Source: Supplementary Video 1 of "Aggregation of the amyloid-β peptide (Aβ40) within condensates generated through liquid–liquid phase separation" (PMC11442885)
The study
The authors trap water-in-oil microdroplets containing Aβ40, the crowding agent PEG and the small cationic aminosterol claramine in a PDMS device, and follow them by fluorescence microscopy. No cells are present. Water slowly leaves each droplet through the oil and PDMS, so the droplet shrinks and its contents become more concentrated.

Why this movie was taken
It is cited with the experiments on the behaviour of Aβ40 in trapped microdroplets. The starting mix in these experiments was 7 µM human Aβ40, 10% of it labelled with Alexa Fluor 488, with 5% PEG in Tris buffer pH 7.4 at room temperature. Single greyscale panel; brightness most likely reports labelled Aβ40. The large round outline is one microdroplet in oil. The text available does not give this movie's own caption, so the claramine ratio (0.25 to 3 were used in the study), the exact dye and the type of microscope are not certain. Frame interval and scale are not given.

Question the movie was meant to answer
How does the distribution of fluorescence inside a microdroplet change over time as the droplet loses water?

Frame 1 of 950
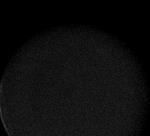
The system is a cell-free droplet of buffer in oil, in which Aβ40 is held with PEG and claramine. Aβ40 is a largely disordered peptide carrying a net charge of about −3 at pH 7.4, with a charged, metal-binding N-terminal half and a hydrophobic core and C-terminus. Claramine's positively charged polyamine could bridge and neutralise the peptides, while PEG takes up volume and favours peptide-peptide contact. As water escapes through the oil and PDMS, all the solutes concentrate together, salt included, so the droplet slowly moves across its own phase diagram. The experiment asks whether the peptide stays dissolved, separates into a dense liquid, or aggregates into solid clumps or fibrils; in other work Aβ40 readily forms amyloid, usually after a lag.

At the start the labelled Aβ40 appears dissolved and well mixed: its signal is faint and nearly even across the droplet, with no distinct assemblies, and the fine texture after brightening is noise and compression. Oligomers too small to resolve could still be present, and only a tenth of the peptide is labelled. One stretch of the droplet's edge is brighter. Amphiphilic Aβ40 may be adsorbing at the oil interface there, but a one-sided rim could equally be refracted light.

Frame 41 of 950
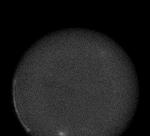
The droplet is losing water and its dissolved labelled Aβ40 is concentrating, without any clear bulk phase separation. Its diameter falls by about 15%, which would raise solute concentration roughly 1.4-fold if it is flattened and 1.6-fold if spherical, while PEG, claramine and salt concentrate too. The interior signal rises more, about 2.5-fold and steepest at the start, so dilution loss alone does not explain it; background subtraction or nonlinear display could exaggerate the gain, as could less quenching of the dye.

A bright body enters view at the lower part of the droplet as shrinkage draws it inward. It may be an Aβ40-rich condensate or aggregate, but it could predate its appearance, so this is not evidence of nucleation now. A fainter patch near the opposite side persists and sharpens; it was faintly present at the start, so the earlier "no distinct assemblies" was too firm. The one-sided rim follows the retreating interface, which fits adsorbed peptide but does not exclude refraction.

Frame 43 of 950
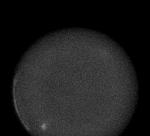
The Aβ40-bright body is mobile. Over just two frames it travels about 15% of the droplet's diameter, up into view and toward the rimmed side, while the droplet's size and its diffuse Aβ40 signal barely change. If it is the same body, shrinkage cannot have carried it this far, so my earlier explanation that shrinkage drew it inward now looks inadequate. It is not firmly anchored and is probably carried by flow inside the droplet, perhaps driven by uneven water loss or surface-tension gradients. Diffusion is possible if frames are far apart. It could be suspended or sliding along the upper or lower interface.

The body stays compact, but at this resolution it could be a liquid condensate or a solid aggregate. The rim keeps its place while the body moves, so the droplet is not turning as a whole in the image plane; an adsorbed layer and refraction both remain possible. The surrounding peptide still looks mostly dissolved, with no new phase separation.

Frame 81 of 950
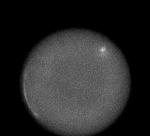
The droplet is gathering pre-existing Aβ40-rich material while its dissolved peptide concentrates further. The mobile body first crosses quickly, staying near the periphery, from the rimmed side to beside the fainter patch on the opposite side. It then slows and backs toward that patch until the two overlap as one brighter spot. A faint tail beside the spot at the end means fusion is not proven: the bodies may have coalesced, stuck together, or merely overlapped at different depths. Internal flow or sliding along the curved interface probably brought them together. The slowdown could mark a stagnant zone or local adhesion.

Meanwhile the diameter falls about 13%, enough to concentrate solutes roughly 1.3- to 1.5-fold, and the diffuse signal rises by a similar order. Small clumps appear at the upper, then lower end of the rim, possibly one moving body. They favour some Aβ40 at the interface, although the smooth rim could still be refraction. Most peptide remains diffuse, without widespread phase separation.

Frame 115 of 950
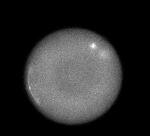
The Aβ40-rich bodies that overlapped are separating again, so my earlier suggestion that they may have coalesced now looks wrong. They part early in the interval and the gap first widens slowly, with the compact body and the more diffuse patch drifting opposite ways along the periphery. Near frame 108 the whole droplet shifts by about 3% of its diameter; the compact body follows only partly and the patch hardly moves up with it, so the gap opens abruptly to about 14% of the diameter. Shrinkage alone should bring them closer, so slow internal flow or sliding on the curved interface probably starts the separation. Their unequal response to the shift favours different depths or contacts with the wall, which would also explain the overlap and the patch's blur, though brief, reversible sticking is possible. Without fusion, the encounter cannot tell liquid from solid.

The droplet narrows by about 11%, and its diffuse signal rises about 1.4-fold, close to the 1.3- to 1.4-fold expected from water loss. Most labelled peptide therefore still appears dispersed. A compact bead appears partway along the rim and persists, probably Aβ40-rich material at the interface; it may have moved there rather than formed there.

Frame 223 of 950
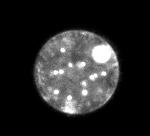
The labelled Aβ40 now demixes from a mostly dispersed state into dense assemblies. The droplet loses about 12% of its diameter and stops shrinking measurably near frame 170, while its compact body brightens. The diffuse signal peaks earlier, near frame 130, then falls by about 15% although shrinkage is still concentrating the droplet, and it levels off before distinct new foci appear. Peptide leaving for visible foci therefore does not explain that fall; bleaching, self-quenching of crowded dye or clusters too small to see could.

Weak mottling and a patch at the lower edge come first. Many small foci then appear almost together, from about frame 175, and brighten in place, slowly until about frame 205 and then steeply, suggesting concentration has crossed a threshold for nucleation. Only in this steep phase do the first peptide-poor gaps darken, the clearest sign of a depleting dilute phase. The pre-existing body grows fastest: its saturated area doubles within about eight frames, it reaches about a fifth of the droplet's diameter and it engulfs the fainter patch beside it. It probably acts as a seed or sink for peptide; saturation exaggerates these sizes.

The new foci barely move, unlike the earlier roaming body, so they are probably held at an interface or in a stiffening interior. Close neighbours do not visibly fuse, yet the large body is round: liquid condensates and solid, spherulite-like aggregates both remain possible. The rim bead I called persistent faded early.

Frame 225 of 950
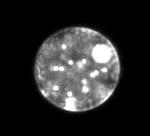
The droplet and its peptide assemblies are being rearranged mechanically, with no visible new nucleation. In a single-frame jump, the droplet shifts by about 3–4% of its diameter at unchanged size, and the small Aβ40 foci shift with it, roughly keeping their pattern. The large body and the faint central patch hardly move, so the large body draws away from the rim it touched and a focus separates from the patch beside it.

The foci are therefore probably attached to the droplet's interface, whereas the large body and patch lie at other depths or sit against the chamber wall. That weakens my earlier suggestion of a stiffening interior, because one continuous gel should carry everything together. Compression could, however, have left those two regions un-updated.

The lower-edge patch becomes brighter and more compact, and parts of the rim brighten, too abruptly for growth; displaced material or a focus change is likelier. Neighbouring foci stay unfused, leaving liquid versus solid open.

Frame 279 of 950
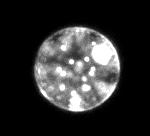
The droplet has moved from a burst of nucleation into coarsening and circulation of its Aβ40-rich assemblies. Its diameter no longer falls measurably, so this change does not depend on further visible shrinkage. Most foci now drift anticlockwise around the centre at a nearly steady pace, typically by 3–11° and up to about 7% of the diameter, with some near the centre hardly turning. Slow swirling flow or sliding along the interface could do this; my earlier "barely move" describes only the time before the droplet shifted.

The same drift carries the focus below the large body up into it, where it persists as a bump, then blends into a smoother outline. This favours slow, liquid-like coalescence, but saturation and overlap in depth could mimic it. The bright area of the large body grows by about half, though much of that is a ragged extension toward the rim rather than one rounded drop. Touching pairs turn and shift yet stay two-lobed, so those assemblies are probably very viscous or solid, or separated by an adsorbed layer. A satellite also emerges beside the large body, either newly formed or uncovered.

The background peptide sorts into broad brighter and darker zones, suggesting local enrichment and depletion, although out-of-focus assemblies may contribute.

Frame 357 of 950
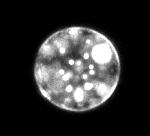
The droplet stays at constant size, and its Aβ40-rich assemblies keep circulating while some of them compact. Most small foci drift anticlockwise around the centre, by roughly 5–20°, at about the same pace as before, while the large body and the bright rim stretches hold station. Slow swirling flow or sliding along one interface would explain this; the unequal angles argue against a rigid shell.

The lower-edge assembly loses its upper bump, narrows, then detaches from the rim as an oval body. The large body loses its ragged rimward extension, about a quarter of its bright area, and ends nearly round. Both changes fit liquid-like retraction under surface tension, though depth shifts or fading haze could mimic them, and the oval's failure to round fully suggests high viscosity or overlapping bodies.

One touching pair slowly parts into two foci, so its earlier refusal to fuse is weaker evidence for solidity than I implied; they may never have been in true contact. Diffuse patches near the periphery sharpen, and a small focus becomes distinct within the faint central patch, through local enrichment or movement into focus.

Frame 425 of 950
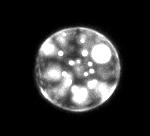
The Aβ40-rich assemblies are now coarsening mainly by joining together. Droplet size holds steady, and after slow drift for about half the interval, large changes come in quick succession. The hazy patch at the rim opposite the large body moves inward and becomes a bright, blurred body; two patches above it give way to one larger body; and the lower oval abruptly widens as a small focus arrives at its flank. The last two changes come within the same two frames, and most foci turn anticlockwise by almost 3° in that step, so the merging bodies probably push the surrounding fluid. Lastly, a thick curved bridge appears between small foci. Such jumps fit coalescence better than slow peptide uptake.

The hazy patches are therefore probably out-of-focus condensates rather than local enrichment of dissolved peptide, as I suggested earlier; darker gaps open around them as they gather. Fast merging favours a liquid, but the lobes persisting on the lower body suggest incomplete or viscous fusion, or overlap in depth.

Outside that step, the central foci keep drifting anticlockwise without clear growth, and the large body stays about the same size, giving no clear sign that it is still drawing in peptide.

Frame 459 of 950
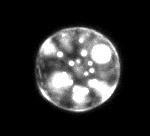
The Aβ40-rich assemblies keep coarsening by joining, with no measurable change in droplet size. First, the near-focus body beside the lower assembly connects with the bright mass at the rim, forming a continuous band. Then, within about six frames, the blurred body, the curved bridge and much of the haze behind them give way to one large, saturated body, and the site the blurred body occupied goes dark. This relocation of existing material fits coalescence far better than uptake of dissolved peptide, and suggests that the bridge was part of a larger out-of-focus condensate.

The new body smooths slowly afterwards, and one oval central focus becomes rounder, as surface tension acting on a liquid would produce. Yet sharp lobes persist on the new body and the lower assembly stays angular, so some contacts are probably viscous, partly solid or merely overlapping in depth. Central foci drift slightly anticlockwise without merging; the original large body is unchanged, so ripening by peptide exchange is not apparent.

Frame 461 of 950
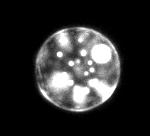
The Aβ40-rich material rearranges in one abrupt step, probably another coalescence. Within a single frame, the large wedge-shaped mass against the rim disappears, leaving a dark site with only faint haze, while the neighbouring hazy patch farther along the rim, toward the large body, brightens into a blurred body. The simplest reading is that the wedge touched this out-of-focus condensate and was pulled into it by surface tension. Such rapid transfer favours a mobile liquid over a solid aggregate stuck to the interface, but the wedge could instead have detached and slid out of focus. The new body looks smaller than the lost mass, so some peptide probably lies above or below the focal plane, though saturation prevents an accounting.

The small focus that seemed to touch the wedge hardly moves, so the two were probably at different depths. Elsewhere, the lobed assemblies and large body are essentially unchanged, as is droplet size, so no shrinkage accompanies this jump.

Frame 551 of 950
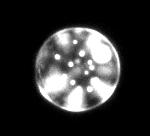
The Aβ40-rich assemblies now sort into large masses that move toward the droplet's edge and small foci that stay separate nearer the centre, with no measurable shrinkage. The lobe of the left-hand mass separates as a round focus, then that of the lower mass does the same. These lobes were therefore probably independent foci overlapping at another depth or only loosely touching, so I was wrong to count them as evidence for viscous, incomplete fusion.

The freed foci and most others keep drifting slightly anticlockwise, while the lower mass moves outward and the opposite way, tapering toward the centre and ending broadly joined to the rim. Different layers of flow, or sliding along opposite interfaces, would explain this; the outward spread may be wetting of the interface.

The original large body gains an extension that enlarges mainly in abrupt steps, the largest of them late on. Each step probably marks a meeting with an out-of-focus condensate, rather than steady peptide uptake; saturation leaves fusion or overlap open. Other small foci do not visibly grow, while the one near the top becomes clearly smaller. It may be losing peptide to larger neighbours, though haze beside it clears at the same time. A close pair remains unfused.

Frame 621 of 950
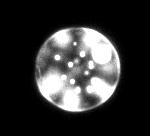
The Aβ40-rich assemblies keep coarsening at constant droplet size, now perhaps by ripening as well as joining. The smallest-looking focus, near the top, keeps shrinking while most of its neighbours hold steady. That is expected if peptide leaves strongly curved condensates for larger ones, and bleaching should affect all foci alike. Yet the small focus below the close pair does not change measurably, so ripening is not general, and drift of the top focus out of focus remains possible.

The close pair gradually closes its gap into one necked shape, suggesting early coalescence, though overlap in depth could look the same. Well into the second half and quickly, a hazy patch at the top disappears as the large body's extension expands to the rim, probably absorbing it.

The lower mass slides clockwise along the rim and withdraws from a focus at its tip. Its earlier taper was thus probably partly an overlapping focus, weakening my wetting interpretation. Foci nearer the centre barely move, so their swirl has nearly stopped while rim-associated condensate remains mobile.

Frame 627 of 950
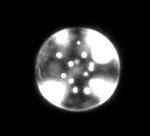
The Aβ40-rich masses at the droplet's edge join in a rapid burst, with no measurable change in droplet size. Within two frames the lower mass disappears from its site and becomes continuous with the left-hand mass, which then compacts against the rim and withdraws from nearby foci. This transfer and rounding fit coalescence of a mobile liquid, probably as surface tension shortens their shared boundary. The hazy patch below the large body then fades while the lower right-hand mass broadens along the rim and the large body fills out toward it; one or both probably absorbed it, although movement in depth remains possible.

After the first merger, most small foci drift clockwise by about 5–8°, opposite to their earlier swirl, so flow from the moving condensate probably drags them. Two foci emerge from the masses' edges unabsorbed, supporting different depths. The close pair is now more sharply necked, so my suggestion of early coalescence looks doubtful.

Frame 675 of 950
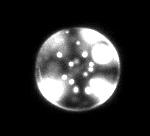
The Aβ40-rich phase is now separating into distinct bodies, with little clear new coalescence and no measurable change in droplet size. A dark gap first hints at itself on the rimward side of the original large body, then widens to leave a nearly round body against a separate, rim-hugging mass. The round outline fits a condensate shaped by surface tension, although a spherulite-like solid could also be round. I was therefore probably wrong that this body had absorbed its neighbours into an extension: much of that mass was out-of-focus condensate overlapping it.

The hazy mass on the other side of the top fades, then late on spreads along the rim away from the large body, probably sliding or changing depth. A small focus appears beside it at the rim, more likely uncovered than nucleated.

The close pair parts slightly, further evidence against coalescence. The shrinking focus near the top now holds its size, so any ripening has paused or its dimming was partly a change of depth. Several lower foci creep anticlockwise again, so the merger-driven flow has apparently subsided.

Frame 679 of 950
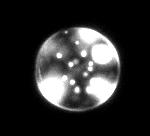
The Aβ40-rich phase is circulating again in a short, anticlockwise burst, with no measurable change in droplet size. The hazy condensate at the upper rim leads: it slides roughly 20° along the interface, making much of that move within a single frame, then dims and spreads while a dark, peptide-poor site opens behind it. This supports sliding, though the dimming suggests it also shifts in depth. Most small foci follow by only about 2–5°, and the masses to either side of the original large body shift slightly the same way. Drag from the moving condensate would explain this order, but a common internal flow could carry everything, fastest near the interface.

The large body hardly moves and the dark gap on its rimward side widens, further evidence that it is a separate body, perhaps held against a wall. One faint focus below the close pair also stays put, probably at another depth. The focus beside the lower right-hand mass overlaps it more, but retains its outline, so fusion is not shown.

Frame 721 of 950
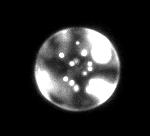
The Aβ40-rich phase changes in two quick steps after a quiet start, with no measurable change in droplet size. First, the mass at the upper rim shifts toward the original large body, the dark gap between them closes, and a single smooth, teardrop-shaped body results. Because peptide also clears from the upper rim and later beside the body's rimward flank, coalescence with rounding by surface tension now seems more likely than overlap alone, although saturation hides any internal boundary and earlier apparent mergers here came apart.

Late on, the lower-left mass retreats clockwise along the rim, leaving haze where it was. It has probably slid along the interface and partly changed depth, since its bright area falls by far more than slow dissolution would explain. The focus at its edge is left intact, so the two had not fused.

A hazy patch gathers around the small rim focus near the top, probably condensate moving in. Other foci shift only slightly, and the close pair stays unfused.

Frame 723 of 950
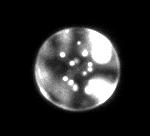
The Aβ40-rich mass at the lower-left rim leaves its site in a rapid continuation of its retreat, with no measurable change in droplet size. Within two frames its saturated area collapses to thin bright stretches against the interface and a broad haze. No neighbouring mass visibly gains a matching area, so most of the condensate has probably moved above or below the focal plane. It may have slid over the curved interface or been drawn into an unseen body, and saturation could hide some transfer. Nearby foci remain intact, and such a selective loss argues against general dissolution or bleaching.

Most foci turn clockwise together by roughly 2–4°, and the edges of the large masses shift slightly the same way, so the moving condensate probably drives a swirl through much of the droplet. The similar angles suggest near-rigid rotation, but over too short a step to show that the interior is a gel. The patch at the upper rim dims, leaving its small focus distinct, so condensate gathering there was transient. The close pair remains unfused.

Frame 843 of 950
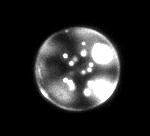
The Aβ40-rich bodies mostly separate again or settle into loose contact, and droplet size still does not change. Roughly midway, the rimward tail of the original large body fades to haze, leaving a nearly round body that then broadens only slightly. Retraction of a liquid tail could do this, but such a small gain fits better with a separate condensate changing depth, so I was probably wrong to favour coalescence there.

The lower right-hand mass also frees a round focus from its tip, so that lobe had not fused either. The three lower-left foci draw together and the lower two become one elongated, lobed shape. It fails to round up afterwards, so fusion may be slow or blocked, or the foci may simply overlap.

Most foci first continue clockwise, the top one by about 13°, and the swirl dies away by about frame 760. The hazy condensate near the upper rim then slides roughly 20° anticlockwise within about ten frames, and the foci begin to turn slowly the same way, so moving condensate may again be steering the flow. During the clockwise phase several outer foci turn by about 10° while some nearer the centre hardly turn, which argues against a rigid, gelled interior.

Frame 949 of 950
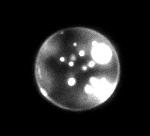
The Aβ40-rich foci now coalesce, giving the movie's clearest evidence that they are liquid condensates. The three lower-left foci draw together, pass through a lobed oval and become one round body over roughly 70 frames. The close pair then necks, closes and rounds up too. Each product's diameter is about what spheres of conserved volume would give, so overlap in depth is unlikely. My earlier doubts about both groups, including that the lower-left shape failed to round up, now look wrong: their fusion was delayed, probably by slow film drainage, an adsorbed layer or high viscosity.

Most foci swirl anticlockwise again, the top one by about 20°, and the lower-left haze slides the same way toward the lower right-hand mass. That mass and the focus touching it stay lobed, and a small lobe emerges on the large body, so not every contact fuses. Droplet size is unchanged. No fibrils are visible, though small ones or a stiffened interior in the large masses cannot be excluded.

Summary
Aβ40, PEG and probably claramine share a droplet that concentrates as water leaves; attraction and crowding can then split the peptide into dilute and dense phases. At frame 1 the labelled Aβ40 looks almost uniformly dissolved. By about frame 170 the droplet's diameter has fallen a little over 40% and shrinkage stops, which would concentrate solutes about threefold if it is flattened and roughly fivefold if spherical. The diffuse signal rises until about frame 130, while one or two pre-existing Aβ40-rich bodies move around, then falls about 15% before distinct new foci appear. Many foci emerge almost together from about frame 175 and grow steeply after frame 205, when peptide-poor gaps first darken and one body becomes dominant. From then on droplet size is steady, and dense material circulates, gathers at the rim and changes depth. Many apparent mergers (frames 425–723) later came apart or stayed ambiguous. Between frames 843 and 949 two groups of foci each fuse and round up, so at least the small foci are liquid condensates. No fibrils are resolved.

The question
Fluorescence goes from faint and nearly even (frame 1) to brighter but still mostly diffuse (frames 41–115), then to many bright foci and one large body (by frame 223). It later becomes fewer, larger assemblies, many against the rim (frames 459, 675, 949), while the zones between them darken until about frame 780 and then stay constant. The movie answers clearly that labelled peptide moves from dispersed to dense, and that demixing follows water loss. A second droplet from the same study, filmed by confocal microscopy at a 1:1 Aβ40:claramine ratio, also breaks up into dense bodies only once its shrinkage has nearly stopped, at about 60% of its starting diameter. The movie answers only partly what the dense material is: small foci behave as liquids (frames 843–949), but saturation and overlap in depth leave the large masses uncertain. Neither movie is a control, so water loss alone is not shown to be the cause, nor what claramine and PEG contribute; in other work claramine stabilises α-synuclein condensates [PMC11076612].

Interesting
1. Small foci sit close for hundreds of frames, then fuse and round up (frames 843–949), while one small focus near the top shrinks (frames 461–621), as ripening would predict. An adsorbed layer, perhaps claramine-charged, slow film drainage or high viscosity could delay fusion. I am fairly sure of the delay, not its cause, and unsure of ripening. Varying claramine and salt, with FRAP and confocal stacks, would test it.

2. A compact body present before demixing becomes the largest one by frame 223. It may be a seed that lets peptide condense before the threshold for new foci. It can be followed from frame 81 onward, so its identity is fairly secure; its role as a seed is a moderate guess. Filtering or centrifuging the mix, or adding seeds, would test this.

3. Shrinkage stops just before foci appear, yet the foci start to swirl anticlockwise right after the droplet shifts (frames 223–225), turning by nearly 40° up to frame 551. The swirl speeds up or reverses when a large mass moves (frames 411–413, 621–627, 675–679, 717–723). Osmotic balance with the surroundings may halt water loss, while moving condensates or surface-tension gradients drive flow. The timing is clear, the causes speculative. Peptide-free droplets, controlled humidity, tracer beads and varied surfactant would separate them.

